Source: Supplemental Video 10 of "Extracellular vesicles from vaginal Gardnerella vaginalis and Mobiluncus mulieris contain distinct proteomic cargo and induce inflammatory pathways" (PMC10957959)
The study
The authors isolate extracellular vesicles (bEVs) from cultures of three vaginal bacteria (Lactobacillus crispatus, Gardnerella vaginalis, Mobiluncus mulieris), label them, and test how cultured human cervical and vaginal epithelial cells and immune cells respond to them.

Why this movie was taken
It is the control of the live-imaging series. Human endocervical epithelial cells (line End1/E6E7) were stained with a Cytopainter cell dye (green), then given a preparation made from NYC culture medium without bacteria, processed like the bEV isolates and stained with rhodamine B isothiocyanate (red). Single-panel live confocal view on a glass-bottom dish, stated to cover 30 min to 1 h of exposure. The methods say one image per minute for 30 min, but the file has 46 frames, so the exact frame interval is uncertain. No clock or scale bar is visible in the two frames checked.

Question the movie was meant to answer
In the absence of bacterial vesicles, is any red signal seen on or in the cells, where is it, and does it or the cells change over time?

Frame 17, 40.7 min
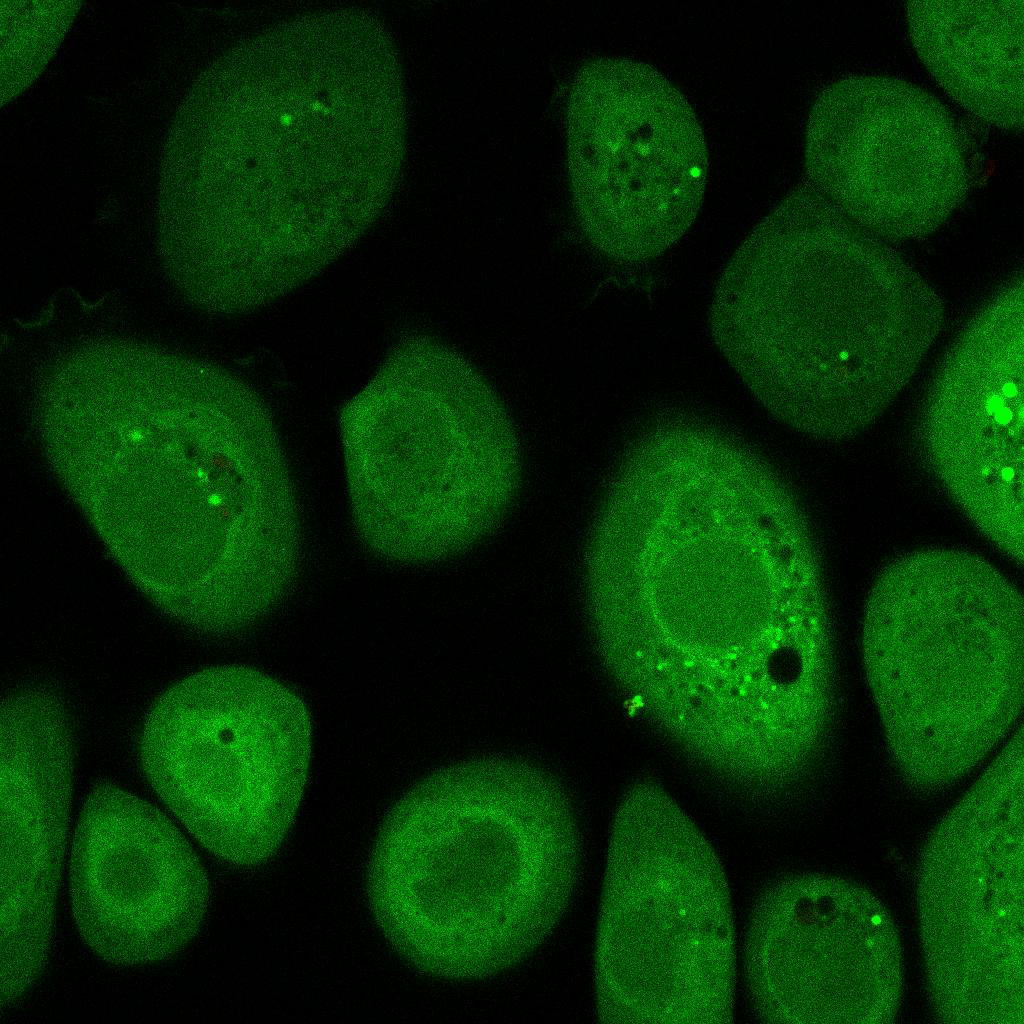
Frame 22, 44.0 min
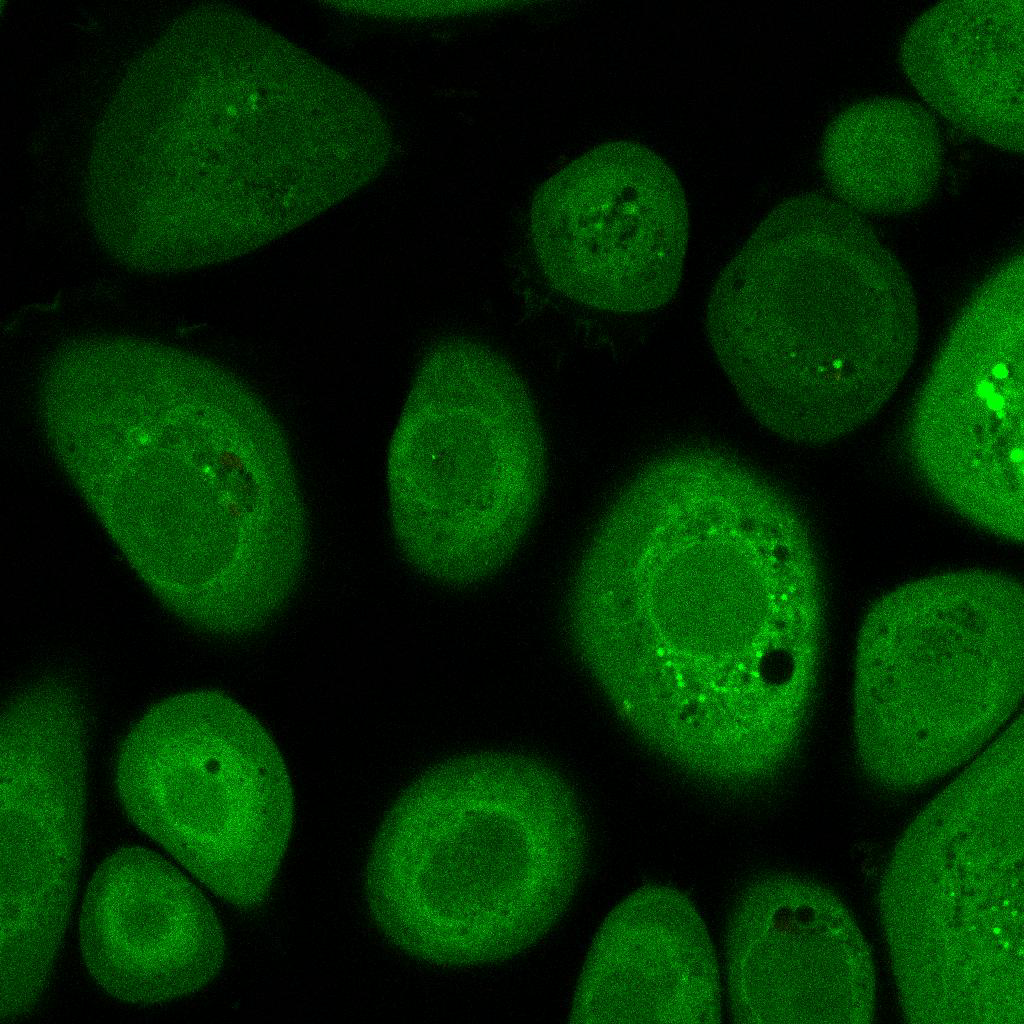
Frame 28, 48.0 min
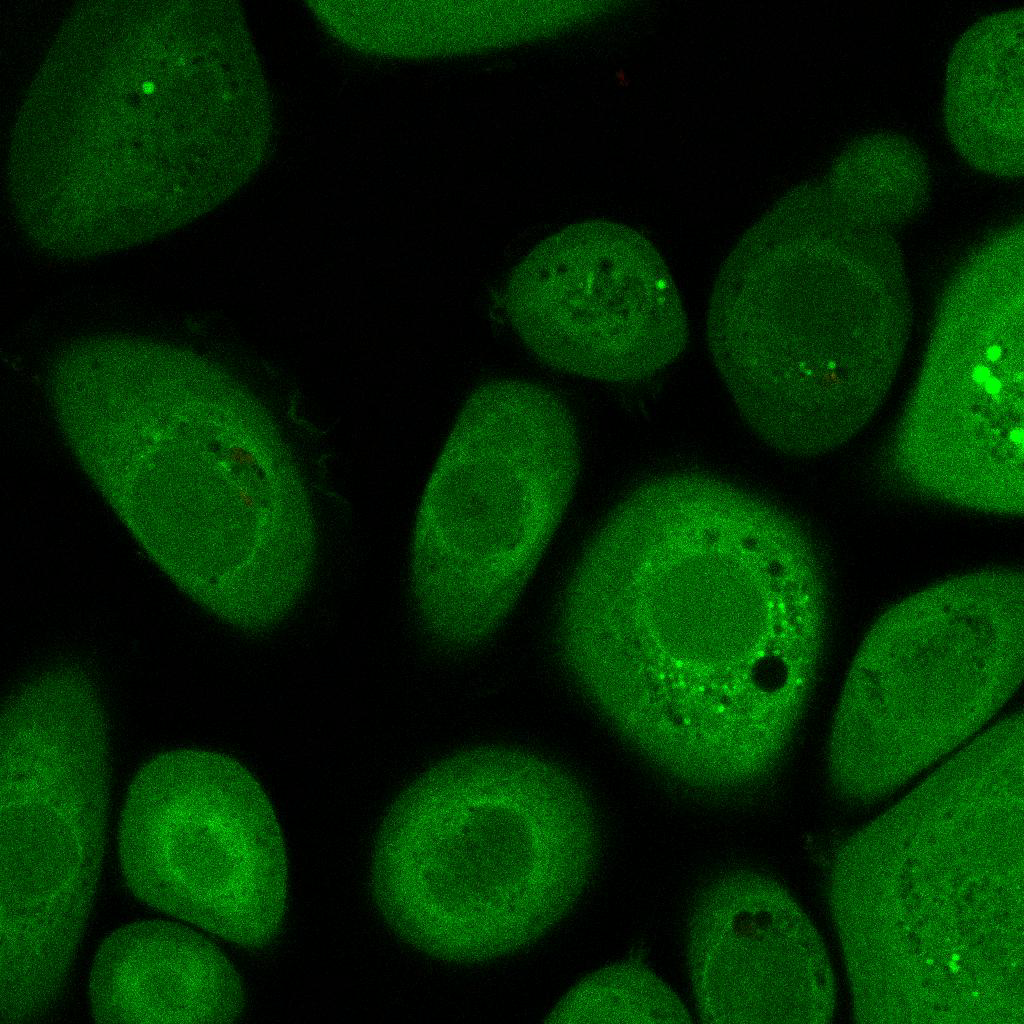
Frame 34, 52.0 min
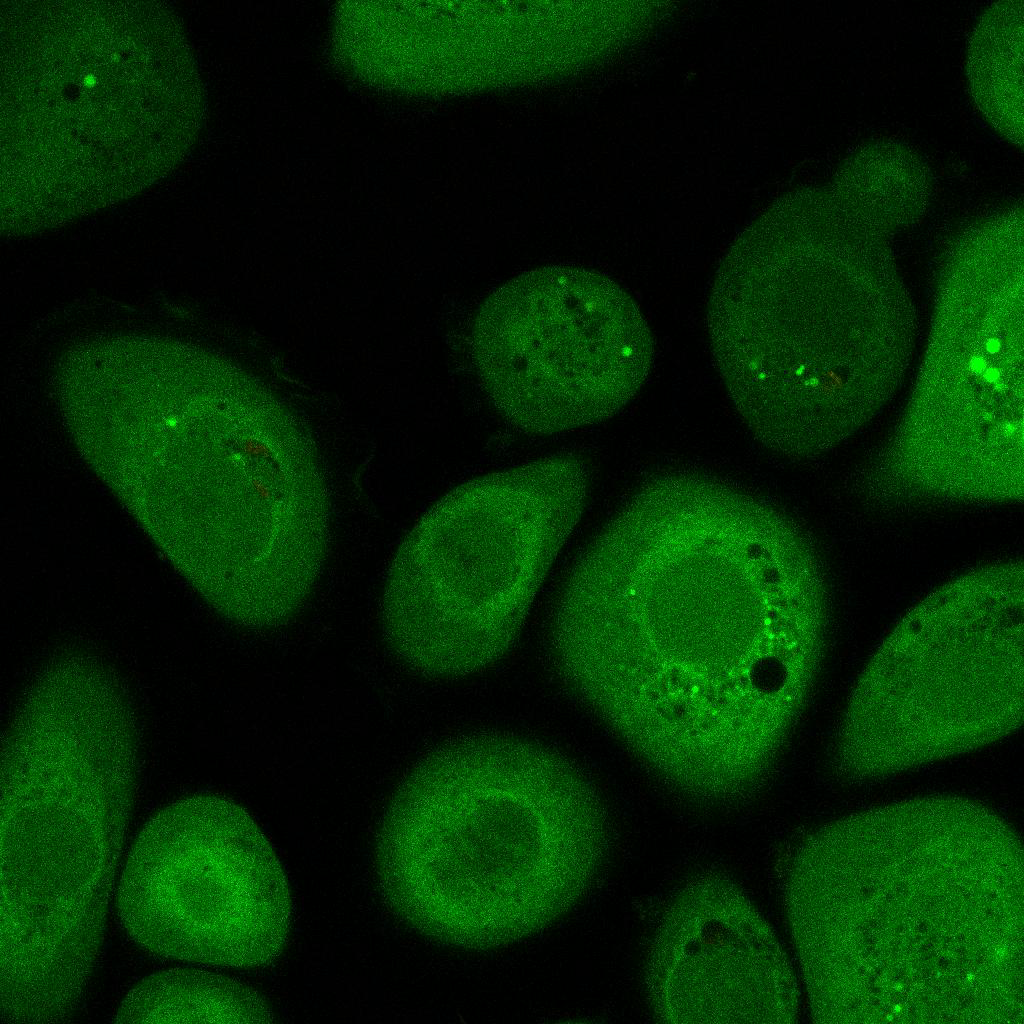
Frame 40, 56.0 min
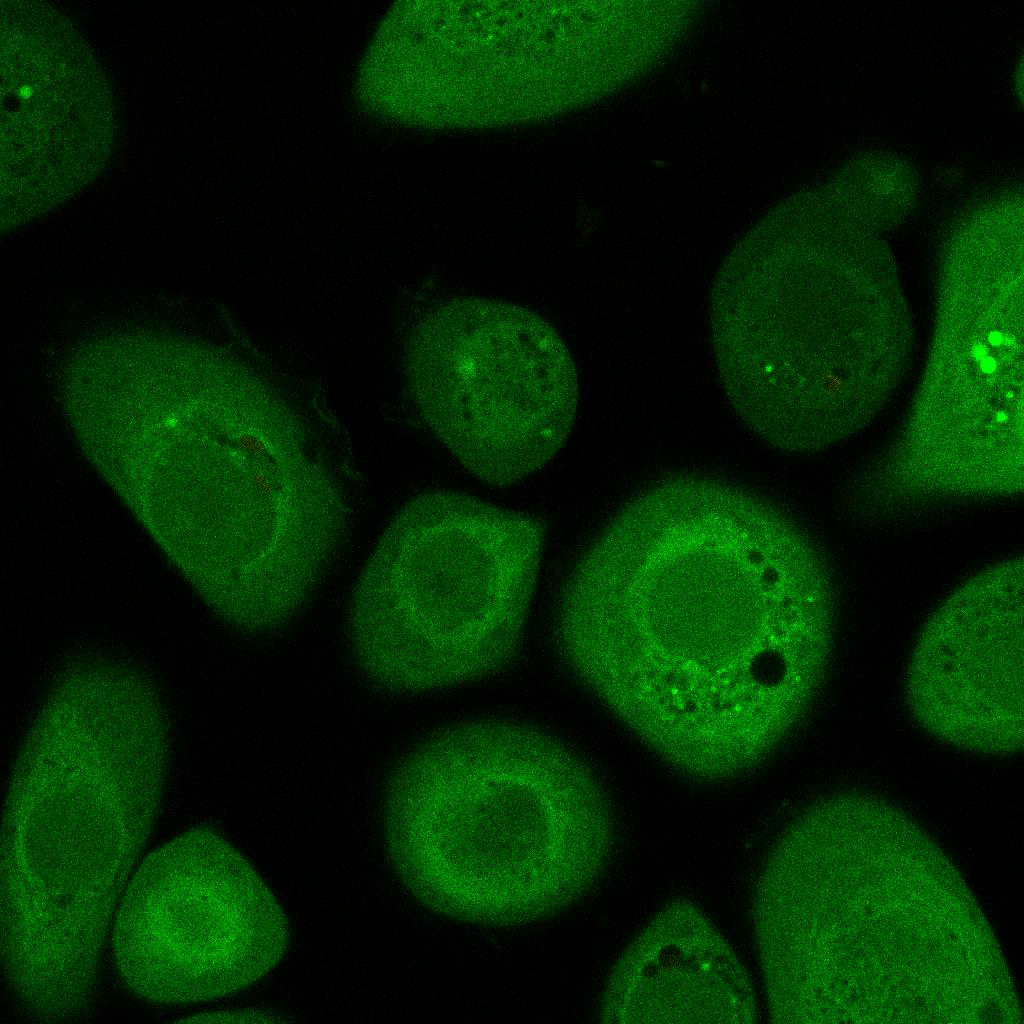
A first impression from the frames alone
A shrunken cell stays attached to its partner, whose rhodamine patch later brightens: possible engulfment or material transfer. Seen: the upper-right cell first has a nucleus and its own boundary, and near 40 min its outer edge carries frilly material with faint rhodamine. Its section then shrinks to a disc within a few minutes, leaves its other neighbour and stays overlapped with the partner through a neck-like zone. The partner's rhodamine compartment brightens after this association begins. Known: epithelial cells can take up parts of neighbours or whole neighbours (entosis, efferocytosis). Inference: cell-in-cell uptake or nibbling could give the partner label without vesicles. The notes treat the two changes separately. Against it, the brightening compartment lies on the partner's far side, and sliding or rounding explains the shape.

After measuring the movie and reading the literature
Rounded cell overlaps neighbour; no transfer seen
In one pair of cells in a vesicle-free control movie, one cell's optical section shrank to a small disc overlapping its neighbour while the neighbour's faint red spot brightened, but the brightening began before the shrinkage, lay on the far side, and no red material was seen passing between the two cells.

The decisive tests, a z-stack and a second cell dye, do not exist for this movie. What follows rests on one pair of cells in one plane.

The reader saw a real change of shape and a real change of red signal, but the link between them fails on timing, place and route.

The upper-right cell begins as an ordinary cell with a nucleus and already shares a boundary with the partner at frame 1. Around frames 18-23 its section shrinks quickly, then dims. From about frame 26 it overlaps the partner's edge, and it still protrudes at frame 46.

The partner's red patch, measured as red minus blue to remove leakage, exists from frame 1. It rises in two steps, after frames 13 and 25, with median flux 1,157, 2,049 and 4,186. The first step precedes the fast shrinkage and overlap; only the second coincides with overlap. It is the only one of five lasting in-cell patches to rise, and left-cell patches stay flat. That speaks against simple focus drift and leaves the rise unexplained.

Transfer needs a route. Red debris sits on the disc's outer edge, away from the partner, and disappears by frame 22. The partner's cytoplasm between neck and nucleus shows no red spot in 0 of 31 frames, that is none, in frames 14-44. Artificial copies at a quarter of the patch's strength were found in 95 of 95 trials, at a tenth in only 9 of 95. Bulk transfer in this plane is therefore unlikely; a trickle or out-of-plane transfer is not excluded.

Engulfment lacks an enclosing outline, a vacuole and a displaced host nucleus, the features reported for entosis in adherent cells. Similar shrinkage without an engulfer occurs in two of five other movies: Video 11 and Video 1, where a cell shrinks from 31,342 to 21,053 pixels against a neighbour and then recovers to 29,795. Neither dims as strongly, so the lifting of our disc is inferred. The full combination was found in none of the five.

My inference is that a retracting cell was cut by one fixed plane at its neighbour's edge, while the patch separately gathered label or entered focus. Non-vesicular carriage of lipophilic dyes is known; rhodamine isothiocyanate was not tested there.

The paper does not describe the event. Supplemental Figure 2 prints what looks like the first frame in its ectocervical row, whereas the legend says endocervical, so the cell line is uncertain. Nothing new is established.

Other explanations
1. Transfer of red from disc or debris to the partner (about 4%). For: the second step (26) comes 4 frames after the debris disappears and coincides with overlap; it is the only one of 5 patches that rises. Against: debris is on the far side of the disc; disc red peak averages 2.2-2.4 against patch 28.7; in the partner's neck-to-nucleus region 0 of 31 frames (14-44) exceed the detection level, while artificial copies of the patch were found in 95 of 95 at 25% strength and 82 of 95 at 15%. At 10% only 9 of 95 were found, so a trickle of small carriers, or carriers outside the plane, is not excluded.
2. Early entosis or efferocytosis (about 4%). For: rounded, dimming, overlapped neighbour, still attached at the end. Against: no enclosure, vacuole or crescent nucleus in 13 frames viewed, 34-46. Early stages could lack them.
3. Detachment with dying or blebbing of the disc cell (about 12%, compatible with (a) above). For: rounding, small bodies at its edge in frames 24-26. Against: no fragmentation; retraction remnants look alike; no viability dye.
4. For the patch rise alone: uptake or concentration of medium-derived label against local movement into focus. Near-constant half-maximum area with rising peak does not separate them; about even.
5. Whole-field focus drift or display scaling: rejected, since other patches stay flat or fall.

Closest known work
PMC5624876 (passages opened), nearest: entosis in adherent A431 and MCF7 cells. Same: a rounded cell associated with a neighbour. Differs: inner cell in a vacuole, crescent-shaped displaced host nucleus, host membrane shown to cover it, stages of 1 to over 24 h. None of these is seen here.
PMC5505699 (passages opened): mitotic deadhesion and rounding enables entosis in epithelial cells. Same: loss of spreading and rounding beside an adherent cell. Differs: mitosis and internalisation shown there, neither here.
PMC5699187 (passages opened): dye enters cells with protein and lipoprotein contaminants rather than in proportion to vesicles. Same: cell label without need of vesicles. Differs: lipophilic dyes, other cells; RBITC not tested in the passages read; its dye-only control gave negligible transfer.
PMC6781437 (abstract only): Eph/ephrin trogocytosis between cultured cells. PMC10837083 (abstract only): efferocytosis by neighbouring intestinal epithelial cells.
Left as new: nothing established; only an unexplained fourfold rise of one control-label patch.

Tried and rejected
Repeated or spliced frames: none obvious; frame difference declines smoothly 7.2 to 5.3. Raw red channel: rejected as leakage. Automatic tracking gave 2-11 long cell tracks per movie and its 60% threshold missed the Video 1 rounding, later measured with seeds, so its zeros are weak. Kymograph through the neck: a shallow dip persists (36-41 against partner about 40-50, frames 29-46), so it shows neither fusion nor enclosure. Green puncta as a focus gauge: rise only in frames 32-38 and do not explain the steps. Rank tests between patch phases give p = 0.0001 and 4e-6, but frames of one patch are autocorrelated, so they say only that the steps exceed frame noise. Some large swings among Videos 1 and 7 patches (up to x7.5) come from tracks that end lower and may be mistracked or extracellular. No direct literature test of RBITC controls in vaginal-cell vesicle work was returned by one search.

